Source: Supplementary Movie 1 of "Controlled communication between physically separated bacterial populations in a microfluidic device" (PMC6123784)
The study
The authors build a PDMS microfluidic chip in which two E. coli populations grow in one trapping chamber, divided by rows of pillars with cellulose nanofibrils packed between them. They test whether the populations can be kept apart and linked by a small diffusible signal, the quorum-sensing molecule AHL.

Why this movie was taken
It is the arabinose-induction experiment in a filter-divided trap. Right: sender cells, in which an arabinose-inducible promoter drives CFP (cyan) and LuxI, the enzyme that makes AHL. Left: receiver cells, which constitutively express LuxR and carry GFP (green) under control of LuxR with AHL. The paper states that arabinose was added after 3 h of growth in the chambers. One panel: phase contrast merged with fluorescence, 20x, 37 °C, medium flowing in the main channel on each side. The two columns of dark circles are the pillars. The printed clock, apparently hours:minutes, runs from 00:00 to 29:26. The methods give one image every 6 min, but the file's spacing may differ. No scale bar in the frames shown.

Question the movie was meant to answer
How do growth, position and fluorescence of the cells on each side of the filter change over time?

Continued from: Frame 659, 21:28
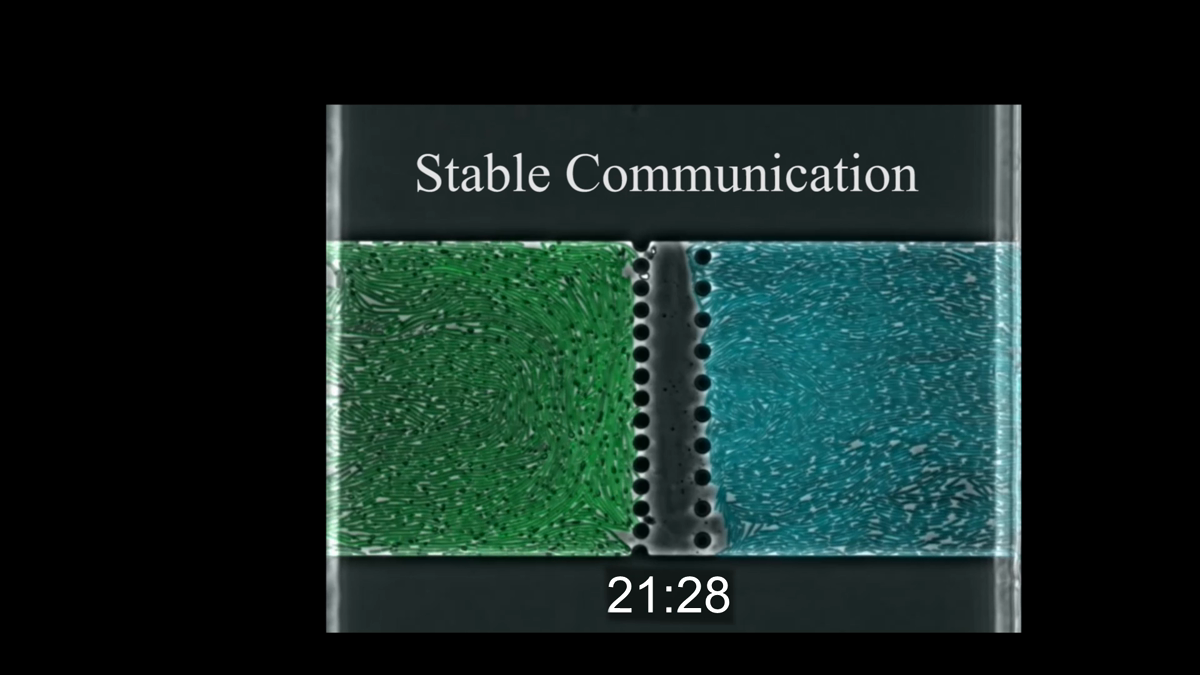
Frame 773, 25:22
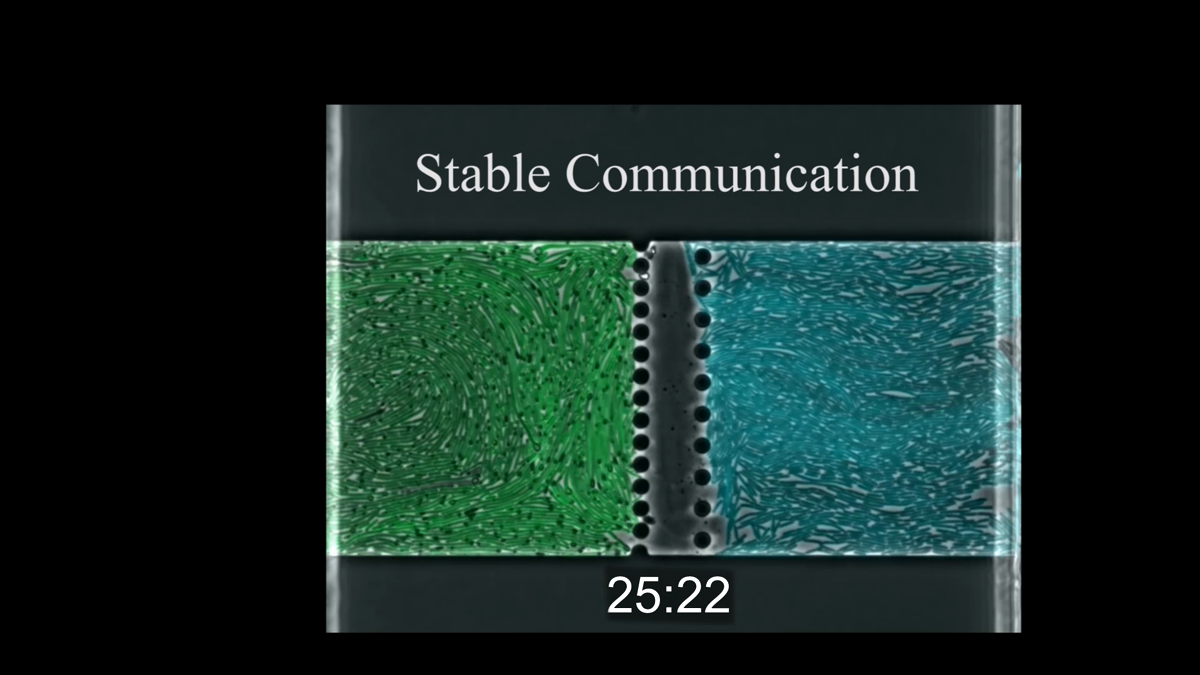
The link holds while both colonies keep turning over by growth and outflow. Receivers act as a conveyor: their whorl of aligned rods drifts from mid-layer toward the channel, while bright cells from the filter side follow, so high GFP now reaches farther out. Carry-over of stable GFP could extend the gradient without any rise in AHL. A few pale, GFP-poor filaments ride within the layer, possibly dead or non-responding cells.

The senders' loose, misaligned pocket is carried out of the lower channel corner by about 23:06, but CFP there does not recover: it stays near 60% of the level beside the middle of the filter. The dimness therefore does not travel with that group of cells, which supports a persistent local cause such as faster dilution, looser packing or weaker illumination. By 25:22 it has spread into a dim lane along the whole lower wall back to the filter, leaving a bright, dense central stream. A fixed illumination pattern would not spread this way, so packing or growth probably contributes.

From about 23:10 senders repeatedly lose cells at the channel edge, with gaps opening and refilling at different heights. They also become looser and apparently longer, with splayed rods near both filter corners, perhaps from slower division or less compression. CFP persists, and the middle of the filter remains free of evident rods.

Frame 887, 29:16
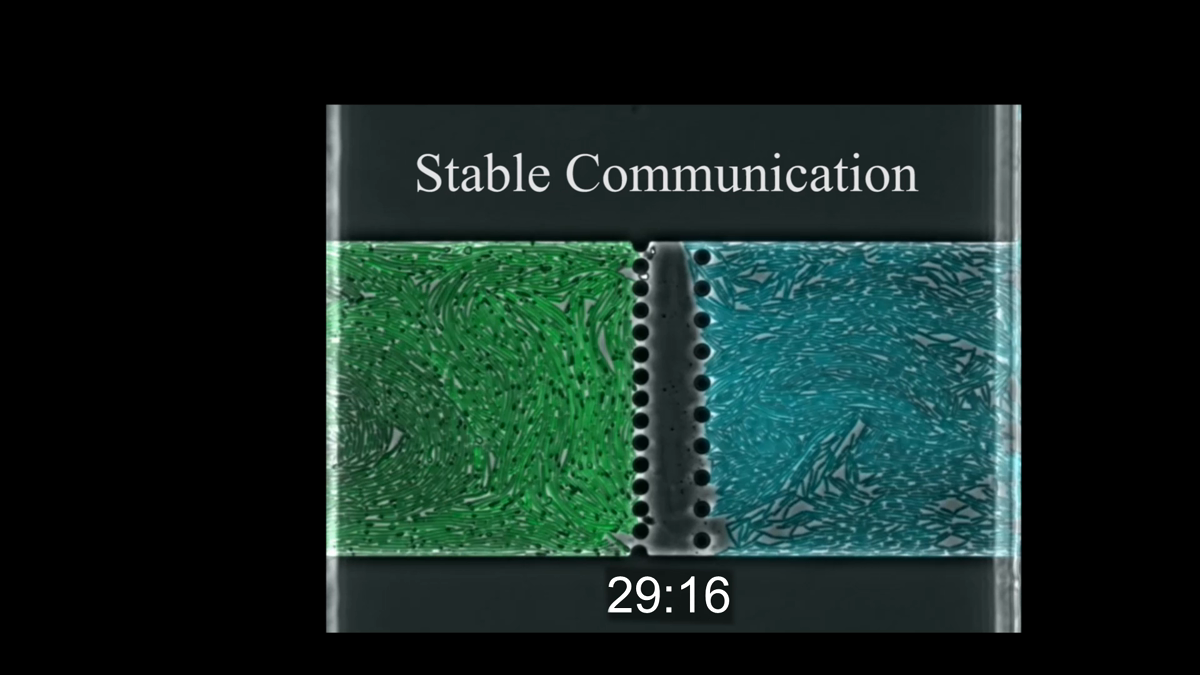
Signalling persists while growth-driven outflow keeps reshaping both colonies. The receivers' dim whorl drifts to the channel edge and shrinks as brighter cells from the filter side spread outward, mostly above it. Channel-edge receivers at similar distances from the filter now differ clearly in GFP, so the smooth AHL gradient I favoured at 18:04 is incomplete: transport of cells with their accumulated GFP, or lineage differences, must also shape the pattern. The long pale filament slides out by about 28:08, so non-responding or dead cells are flushed rather than retained.

Senders are jolted at 26:02. Their steady outward drift stalls or reverses slightly, a void opens at mid-channel edge, and by 26:08 the layer has sprung outward about twice as far as usual, closing most of it. A brief flow disturbance fits better than growth. A patch then goes from the upper channel corner around 26:12 and is resealed by 27:18. Receivers show no comparable jump.

Meanwhile a wedge of splayed rods grows from the lower filter corner, then tilts and stretches channelward by 29:16. It probably marks a packing defect sheared between the dense central stream and the looser cells along the wall. Its rods remain CFP-positive, looking duller partly because they are sparse. The middle of the filter still shows no rods.

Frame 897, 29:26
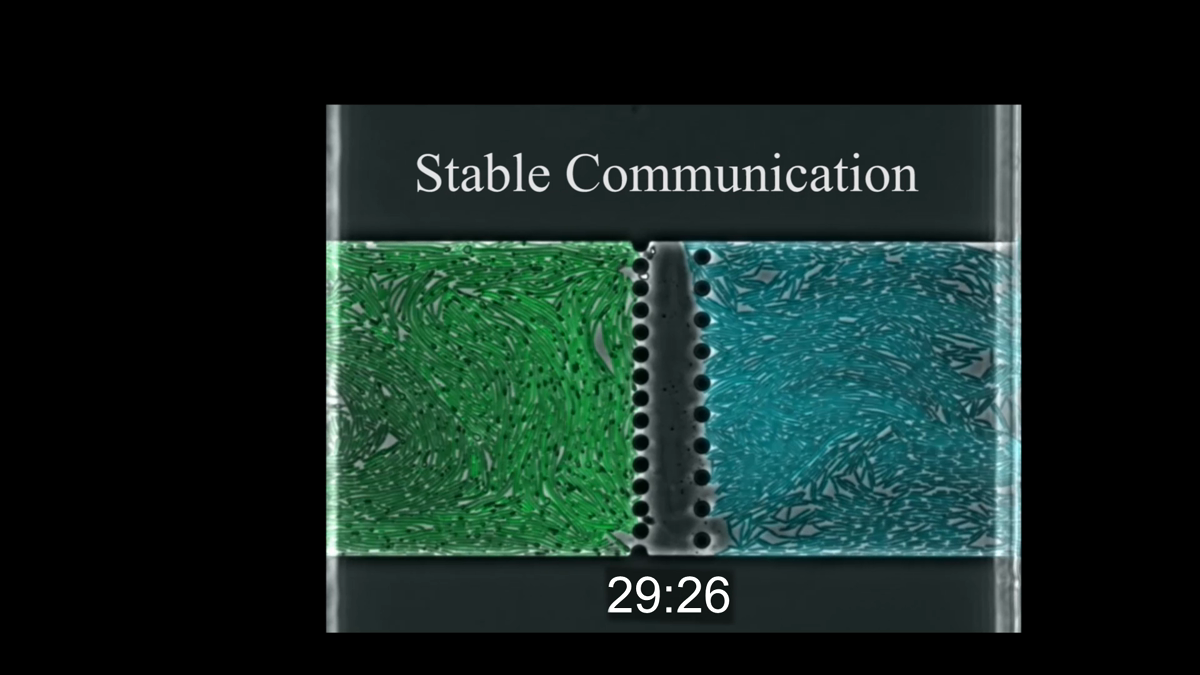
The link is still working at the end, with CFP and GFP held high while growth and outflow turn both colonies over. Senders move most. The wedge of splayed rods slides channelward and leans flatter toward the wall as the dense stream beside it advances, supporting shear between faster and slower lanes. Its base stays near the lower filter corner, so rods there are probably being pulled apart.

By 29:22 senders have closed the gaps in their lower channel corner, while cells leave along the upper edge and a loosened pocket opens there, moving outward by 29:26. Only about two new images appear, roughly 12 minutes if spaced at six, a plausible time for growth-driven displacement.

Receivers barely rearrange: the dim whorl remains at the channel edge and GFP stays highest nearer the filter. With no rods evident in the filter's middle, signalling by diffusing AHL without visible mixing remains the best explanation, though the movie never shows AHL itself.

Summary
Senders and receivers communicate through a molecule the movie never shows. Arabinose should switch on CFP and LuxI in senders; LuxI makes AHL, which crosses the nanofibril filter, binds LuxR and activates receiver GFP. Both reporters are off at 00:00, faint by 03:24 and strong by 05:16–08:24. These are clock readings: the printed clock is playback seconds:frames. The file holds 174 distinct images, about 17 hours if taken every six minutes.

Senders grow from sparse bundles into a dense layer. Receivers start nearly full but repeatedly lose cells and refill. Around 14:00–14:10 an abrupt disturbance, probably a pressure pulse, pushes both colonies toward the sender channel and then back. Smaller jolts hit both sides at once at 06:22, 10:00 and 19:10. Growth rebuilds the colonies by 18:04, with both reporters still on.

From then to 29:26, growth and channel outflow keep both layers turning over, senders moving about twice as far per image as receivers. GFP is generally strongest near the filter, while aligned streams and whorls carry cells outward. No rods are evident in the middle of the filter.

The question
The movie answers this partly. Growth and position are clear: senders fill their side (00:00 to 08:24), both colonies are displaced (14:06) and both are full again (21:28). The populations stay on their own sides, except that CFP-positive cells seem to edge the uppermost sender pillars.

Fluorescence is clear qualitatively. CFP and GFP rise together (03:24–08:24), then part: CFP levels off from about 11:22, dips after the 14:06 disturbance and recovers, while displayed GFP more than doubles between 08:24 and 29:26. GFP was just detectable (about 02:24) before CFP (about 03:10), so the movie does not establish induction order or delay. It also cannot prove AHL is the cause without receivers alone, no-arabinose or LuxI-lacking controls. Display scaling, illumination, packing and the unstated image interval limit quantification.

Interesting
1. Receivers change from short rods at 00:00 to long, aligned rods by 08:24 and remain mostly long. Dark round spots also appear among receivers once GFP is on, move with the cells and are rare in senders. Reporter burden, stress or altered nutrients could delay division; the spots may be protein aggregates or upright rods. I am fairly confident of both changes, not their cause. Test: track single-cell length and spots with and without AHL, and with GFP removed.

2. A GFP-poor receiver whorl drifts to the channel edge by 29:16, leaving cells at similar distances from the filter unequally bright. GFP may record ancestry and movement as well as local AHL. I am moderately confident. Test: track lineages, use a short-lived GFP, and supply uniform AHL; a low-responding lineage should stay dim.

3. Both colonies shift in the same direction at 14:06 and back by 14:10, and lesser disturbances strike both sides in single images at 06:22, 10:00 and 19:10. This suggests that fluid can pass through the filter. Bulk flow could then help or hinder AHL delivery, so transport may not be purely diffusive. The coincidence is clear; its cause is probable. Test: follow a small dye and beads while setting channel pressures.

